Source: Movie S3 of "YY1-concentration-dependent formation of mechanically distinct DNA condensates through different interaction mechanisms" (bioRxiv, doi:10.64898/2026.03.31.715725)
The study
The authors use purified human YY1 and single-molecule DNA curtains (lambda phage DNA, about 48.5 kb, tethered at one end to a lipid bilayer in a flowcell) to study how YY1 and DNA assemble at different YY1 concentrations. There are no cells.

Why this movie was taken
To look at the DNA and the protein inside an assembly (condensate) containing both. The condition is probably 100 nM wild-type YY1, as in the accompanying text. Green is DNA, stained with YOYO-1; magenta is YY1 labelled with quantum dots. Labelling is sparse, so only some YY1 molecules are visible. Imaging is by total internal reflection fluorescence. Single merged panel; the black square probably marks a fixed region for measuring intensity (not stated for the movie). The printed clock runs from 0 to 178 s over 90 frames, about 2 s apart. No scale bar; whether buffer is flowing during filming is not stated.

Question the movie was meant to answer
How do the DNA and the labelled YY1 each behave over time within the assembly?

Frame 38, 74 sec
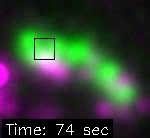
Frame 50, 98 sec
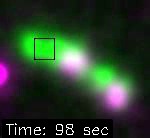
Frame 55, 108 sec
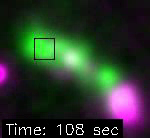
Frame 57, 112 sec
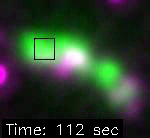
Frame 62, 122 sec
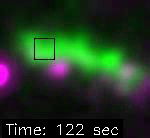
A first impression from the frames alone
Two neighbouring DNA masses touch, merge in appearance and separate again instead of coalescing. Seen: two DNA masses are distinct at 74-80 s. One compact bright mass with dimmer tip DNA follows at 86-112 s, a single elongated mass at 138 s, and two masses again at 168-178 s, when the outer one becomes the brighter. Established: liquid droplets that touch normally fuse and do not come apart spontaneously. Inference: these may be separately condensed DNA segments or molecules joined by a flexible linker, with a bridged network that limits mixing, perhaps exchanging DNA between them. Overlap in projection, or movement in depth, could mimic merging.

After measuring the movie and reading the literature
Two DNA lumps blur together without fusing
In one YY1-DNA assembly, two neighbouring DNA lumps look like a single body for about 16 seconds, but the body stays as long as two lumps and two are seen again, so the movie shows no fusion and cannot tell whether they touched.

The movie cannot show contact, depth or DNA mixing: it has one DNA dye, one plane and clipped display intensities, and this is one assembly. What can be asked is whether two lumps collapsed into one, as fusing droplets would.

Two lumps are real. At 72-88 s they are resolved in 8-9 of 9 frames, and raw green itself has two maxima in most of them. The described sequence is partly wrong. At 90-132 s they are still two, in 21-22 of 22 frames. The outer lump does not become the brighter: it is dimmer in 7 of 7 final frames. It may look greener because magenta whitens its neighbour (inference).

The single appearance at 138-154 s is less firm than I first measured. One test resolved 0 of 9 frames; a wider search resolved 6, 6 or 0 of 9, depending on assumed blur. A similar blur occurs at 54-60 s. The outer edge draws in, from 33.4 to 29.2 px on average, yet in all nine frames it remains 27-32 px from the inner peak, while a simulated single lump reaches only 10-14 px. With brightness matched, the long axis is unchanged. So the pair approached but did not collapse into one compact body.

A dim partner closer than about 18 px is lost by this method, so blurring by the microscope is sufficient. The tip swings sharply at frames 67-70, but frames 68-69 are still resolved and later frames resolve at similar angles; the swing alone is not the cause. A flexible connection is the likeliest reading, with overlap in depth a serious rival. Brief sticking is not excluded; exchange has no support.

Nothing comparable is established elsewhere. In S1 one particle seems to dock on a rod and neither rounds up nor leaves in 20 further frames (by eye). S4 cannot be scored and S2 was only sampled.

The source paper already describes 100 nM assemblies as elongated, loosely associated, multi-DNA bodies with solid-like DNA. Fig 3 plots this same condensate, but only from a box on the main lobe. HP1alpha-DNA work, the nearest paper opened, shows slow coalescence and long-lived separate DNA territories directly with two dyes. What remains is a single YY1 example of a known kind, with the merging itself mainly a matter of resolution. Neighbouring DNAs in two dyes, with unclipped data and depth information, would settle it.

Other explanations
1. Depth overlap or defocus alone, about 20%. For: outer flux rises from 238 to 324 thousand over frames 67-70, as axial motion in TIRF could give. Against: region boundary also moves; no depth data.
2. Real contact with brief bridging, then release, about 12%. For: edge reach shortens and the blur lasts up to 9 frames. Against: contact is not resolved and 6/9 frames may be separable.
3. Fusion, DNA exchange and fission, about 3%. For: nothing measured. Against: no collapse; outer stays dimmer in 7/7 late frames. Exchange itself could not be tested.

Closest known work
Nearest: PMC7932698 (opened at passages; HP1alpha-DNA, cited by the source). Same: mobile protein; DNA kept in separate territories; coalescence slows from within 1 s (147 bp) to minutes (2.7 kbp); two-colour DNA stays unmixed for over 1 h. Differs: bulk condensates, HP1, two DNA dyes, no coming apart. Left as new: only a YY1 example of two linked lumps seen blurring and reappearing.
PMC8059207 (opened at passages): DNA of 28 kb or more forms irregular assemblies. Differs: other condensing agents, no tracked lumps.
PMC7875533 (abstract only): cohesin-DNA clusters fuse like liquids; a contrast.
PMC11788481 (abstract only): simulated arrested coalescence.

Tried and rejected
Multi-Gaussian fits: components swapped and hit bounds; not used. Quantum-dot point spread: one failed run, then motion-broadened (median sigma 10.1 px, n=39), so blur was assumed and varied over 5-7 px. Unmatched long-axis comparison: confounded by flux, replaced. Equal-brightness resolution control: passed trivially, uninformative. DNA exchange from brightness: clipping, boundaries and depth make it untestable.

